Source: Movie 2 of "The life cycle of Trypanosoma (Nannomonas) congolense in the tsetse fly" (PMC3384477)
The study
The authors infect laboratory tsetse flies (Glossina morsitans morsitans) with the parasite Trypanosoma congolense (savannah strain 1/148), dissect them 2 to 78 days later, and describe and measure the parasite forms found in the midgut, proventriculus, proboscis and cibarium.

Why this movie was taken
Most of the description relies on fixed, DAPI-stained cells, and fixation can distort cell shape. This movie shows live trypanosomes released from a dissected proboscis (the fly's mouthparts). The caption identifies them as a cluster of six epimastigotes, a form defined by a kinetoplast (mitochondrial DNA body) anterior to the nucleus. No fluorescent marker is shown; the image looks like phase contrast, which the authors used for fresh dissections, but the optics for this movie are not stated. Single panel, 8 frames. The day of dissection, frame interval and scale are not given, and there is no clock or scale bar.

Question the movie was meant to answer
What shapes do live epimastigotes from the proboscis have, particularly at their ends, and how do the cells move?

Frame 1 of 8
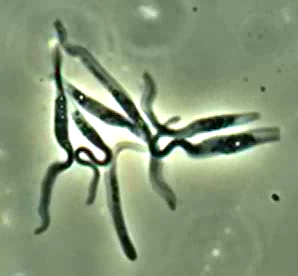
The system is the stage of *Trypanosoma congolense* that colonises the tsetse mouthparts. Each cell is shaped by a corset of microtubules beneath its membrane and driven by one flagellum attached along the body, whose beat normally starts at the tip and deforms the whole cell. From other work, parasites arriving from the proventriculus settle in the proboscis, where epimastigotes anchor to the lining by the flagellum, multiply and give rise to infective metacyclics. These six have been released from that surface, so the movie can show the unfixed shape of their ends and how much they can move.

Here the cells are still grouped, their bodies crossing or touching at several places, though one frame cannot separate true adhesion from overlap. Each has a thicker, dense, granular region, probably holding the nucleus and most organelles, which narrows into a slender, often sharply bent stretch; one cell is folded into a tight S. Several then end in a long, blunt extension far wider than a bare flagellum, so these are probably prolonged cell body, perhaps posterior. The kinetoplasts are not identifiable, so polarity remains provisional. The smooth bends show flexible cells, but whether the flagella are beating awaits later frames.

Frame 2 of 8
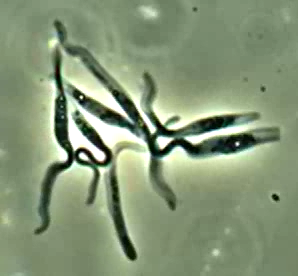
The six epimastigotes keep their posture over this interval, apart from a slight quiver in two slender stretches. In the S-folded cell, the middle limb of the fold moves toward the limb below it by about a sixth of its own thickness, so the small loop narrows a little. The slender parts meeting at the central crossing shift by a similarly small amount. No thick body or blunt extension moves measurably, and no cell glides or separates from the group.

Because only the narrow parts move, drift of the whole cluster is not the cause. A beating flagellum should pass a bend along the attached cell body, and in other trypanosomes this happens several to many times a second. A shift this small could be a nearly idle flagellum, or two frames taken too close together or at similar phases of a beat; without a frame interval the movie cannot yet separate these. The unchanged contacts fit cells that stick to one another, but nearly stationary cells lying across each other would look the same.

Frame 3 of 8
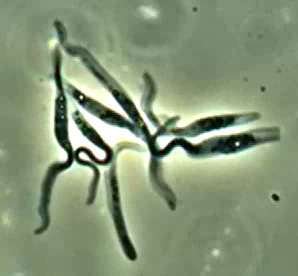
At least one epimastigote now bends clearly, over a short stretch. Where the slender part of the upper right-hand cell meets the central crossing, the dense curved band has thinned and faded, and a short projection there now reads as a straight rod running out from the crossing, with a faint second outline beside it. That doubling probably means something moved during the exposure or that video frames were blended.

A flagellum bending the narrow part of a cell, where little cytoplasm resists it, would produce such a local change; passive slipping, or tilting out of focus, could too. I cannot tell which cell owns the projection.

The S fold reverses its earlier quiver: its middle limb moves back and the small loop widens again, while the cell's blunt extension stays still. A back-and-forth shift suits a weakly working flagellum better than steady slipping. The wavy neighbour and the thick bodies stay in place. The blunt extensions look unchanged too, though compression could hide small shifts there.

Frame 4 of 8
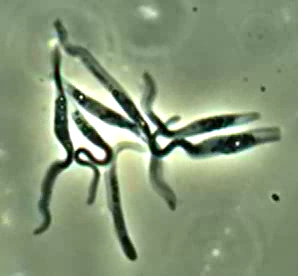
The moving epimastigote has swung its slender stretch back, and the left-hand cell now flexes as well. In the upper right-hand cell the stretch is again one dense curved band, running from the thick body, round the bend and into the blunt upward extension. A bend that comes and goes fits a weak beat or twitch of the attached flagellum better than passive slipping, although a brief tilt out of focus is still possible. The continuous band also suggests that the upward extension belongs to this cell. The short projection, now pale and curved, appears to pass beneath the band, so it is probably the end of another cell.

In the left-hand cell, the curve near the far end of the blunt extension deepens, shifting sideways by about a fifth of its width, and the neck above it shifts too. Successive parts of the cell move in opposite directions, as in a cell bending along its length rather than drifting. The blunt extension is therefore not rigid, though compression may have held back earlier, slower movement.

The S fold's small loop narrows once more and the wavy neighbour keeps its shape. No thick body advances, perhaps because contacts restrain the cells.

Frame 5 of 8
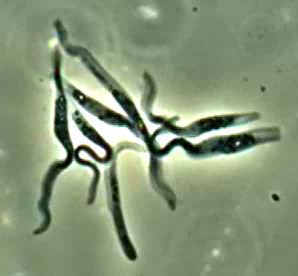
The same epimastigote bends its slender stretch again, so flagellar beating is now the better explanation for what happens here. In the upper right-hand cell, the deep curve next to the thick body has flattened, and a sharper kink now lies where the stretch joins the upward extension. The middle has shifted sideways by more than half its own width while both ends stay put, as expected if an attached flagellum bends a cell held at either side. Two frames cannot show which way a wave travels, so polarity stays open.

The short projection now reads as one curved process running from the central crossing and crossing this stretch in an X. That supports its being the end of another cell, probably one arriving from the opposite side.

The S-folded cell is active too, and its fold is opening. The middle limb moves away from the limb below by roughly two-thirds of its own thickness, far more than in its earlier quivers, while the blunt extension at its end stays still. The left-hand cell keeps its deepened bend. The wavy neighbour changes little and the thick bodies hold their positions, so the cells flex locally without travelling.

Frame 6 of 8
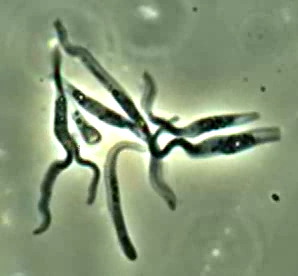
The largest movement so far is in the S-folded epimastigote, whose slender stretch has changed shape within one interval. The fold that was opening is gone: the narrow part now rises from the blunt extension and lies against the neighbouring cell's body. Its own thick body appears to end in a rounded rim with a pale centre, and only a short, faint smudge beside the narrow part points toward it. The cell has probably not broken. More likely, the attached flagellum threw the flexible stretch sideways and out of the focal plane, leaving a tight turn seen nearly end-on. A swimming trypanosome in the study's companion proboscis movie shows a similar bright ring and broken outline when it coils through depth, then looks whole again. Slipping of a stressed fold off its contacts could also release it.

The thick body's far end and the blunt extension stay put, so again the narrow middle flexes between nearly fixed ends. With the fold gone, the pale hook from the central crossing can be followed continuously into the granular rod below, probably another cell's long extension. At the crossing, the slender stretch of the upper right-hand cell eases back only slightly, so the cells do not appear to move in step.

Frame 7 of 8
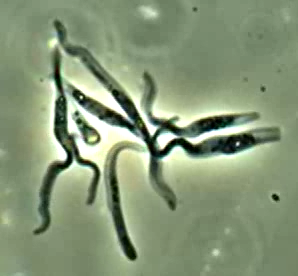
The former S-fold epimastigote shows a little more of its slender stretch, which mildly supports an intact cell bending through depth rather than a broken one. The upper end of the narrow part has drawn slightly away from the neighbour's body and now shows as a distinct dark tip, and the faint smudge pointing from it toward the rounded end of the thick body is darker. That smudge is probably the out-of-focus link, although it does not clearly bridge the gap. The rim on the thick body persists and its centre is brighter, as a tight turn seen nearly end-on could look.

This change is much smaller than the last one, so the bend was fast to form and is now nearly held. The left-hand cell meanwhile relaxes: the curve near the far end of its blunt extension loses about half of the extra bend it gained in frames 4 and 5. A bend that deepens and then eases suits active or elastic flexing of the extension better than slipping in one direction. At the central crossing, the slender parts shift a little and the curved process still makes an X across the upper right-hand cell. Thick bodies gain no ground.

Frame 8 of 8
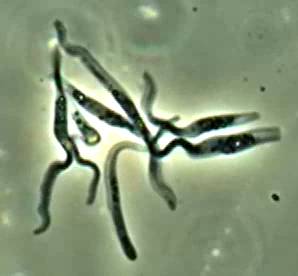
The flexing is clearest at the central crossing again. The curved process there straightens into a nearly direct rod across the slender stretch of the upper right-hand cell, while its short tip stays almost in place. Its outer part also looked straight in frame 3, so it may bend and straighten repeatedly, though the cell it crosses hid part of it in between. Its own attached flagellum is probably responsible, but the cell it crosses could be pushing it.

The former S-fold cell holds its new posture, with the rounded rim still in place. The faint smudge from its dark tip now reaches the rounded end of the thick body as a weak grey bridge. That makes an out-of-focus link, and so an intact cell, more likely, though a defocused bridge is not proof.

Across the movie, live cells keep long, blunt extensions, so these ends are not fixation artefacts. Most extensions stay still, but the left-hand one bent and partly relaxed, so they are not all rigid. The slender regions flex repeatedly without propelling the cluster. Adhesion or weak beating could explain that, and kinetoplast position remains unresolved.

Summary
Each *T. congolense* epimastigote is a flexible cell shaped by a microtubule corset and bent, in trypanosomes generally, by one flagellum attached along the body. Six such cells, released from the proboscis, remain grouped through all eight frames; no real times are available. Each resolvable cell has a thick granular region, a slender bendable stretch and, in several, a long blunt extension. Frames 1–2 show only a slight quiver in the S-folded cell and at the central crossing. In frames 3–5 the slender parts at the crossing bend, recover and bend again, and the upper right-hand cell then largely keeps its new bend. The S fold quivers back and forth through frame 4, opens at frame 5 and is gone by frame 6. Its link to the thick body is lost from view, then reappears as a faint grey bridge by frame 8. The left-hand cell's extension bends more by frame 4, holds that through frame 6 and partly relaxes in frames 7–8. The process at the crossing straightens at frame 8. Flagellar beating probably drives this flexing, but I saw no travelling wave. No cell advances or leaves the group.

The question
The movie answers this partly. Shape is the clearer part: throughout, and best in frames 1 and 5, the unfixed cells have long, blunt extensions and narrow, sharply curved stretches, so fixation is not needed to produce those shapes. Dissection or the medium could still have altered them. I cannot label an end anterior or posterior, because no kinetoplast, nucleus or free flagellum is identifiable; the epimastigote identity rests on the caption. Movement is local flexing without net travel, shown at the crossing from frame 3 on, in the S-folded cell up to frame 6 and in the left-hand cell in frames 4–8. Beat frequency, wave direction and swimming ability are not shown.

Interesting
First, the bending stretch lies between the thick region and the blunt extension, and one extension flexes by about a fifth of its width. If the thick region holds the nucleus, an epimastigote's flagellum should run only forward from about there. Either the blunt extension is anterior, contrary to my earlier guess, or its own flagellum does not drive the bend. In the study's companion proboscis movie, a long epimastigote's posterior extension is captioned as rigid and the bending lies at its other end, which leans toward the first reading. Confidence is low to moderate; labelling the flagellum, nucleus and kinetoplast in live cells would decide.

Second, the cells keep their contacts while their slender parts flex, perhaps because they adhere, as when anchored in the proboscis. In another study, clumps of short epimastigotes from the proboscis were held together at their anterior tips (PMC10765672). Here several contacts lie along slender mid-stretches, so overlap may contribute. Confidence is low. Gentle flow or optical tweezers, followed by electron microscopy of the contacts, could test this.

Third, the S fold quivers, opens and then disappears within one interval, while the other cells change much less. Beating may vary in strength and be independent between cells, or a strained fold may have slipped off its contacts. Confidence is low to moderate; high-speed imaging at several focal depths would distinguish these and show whether the cell stays continuous.

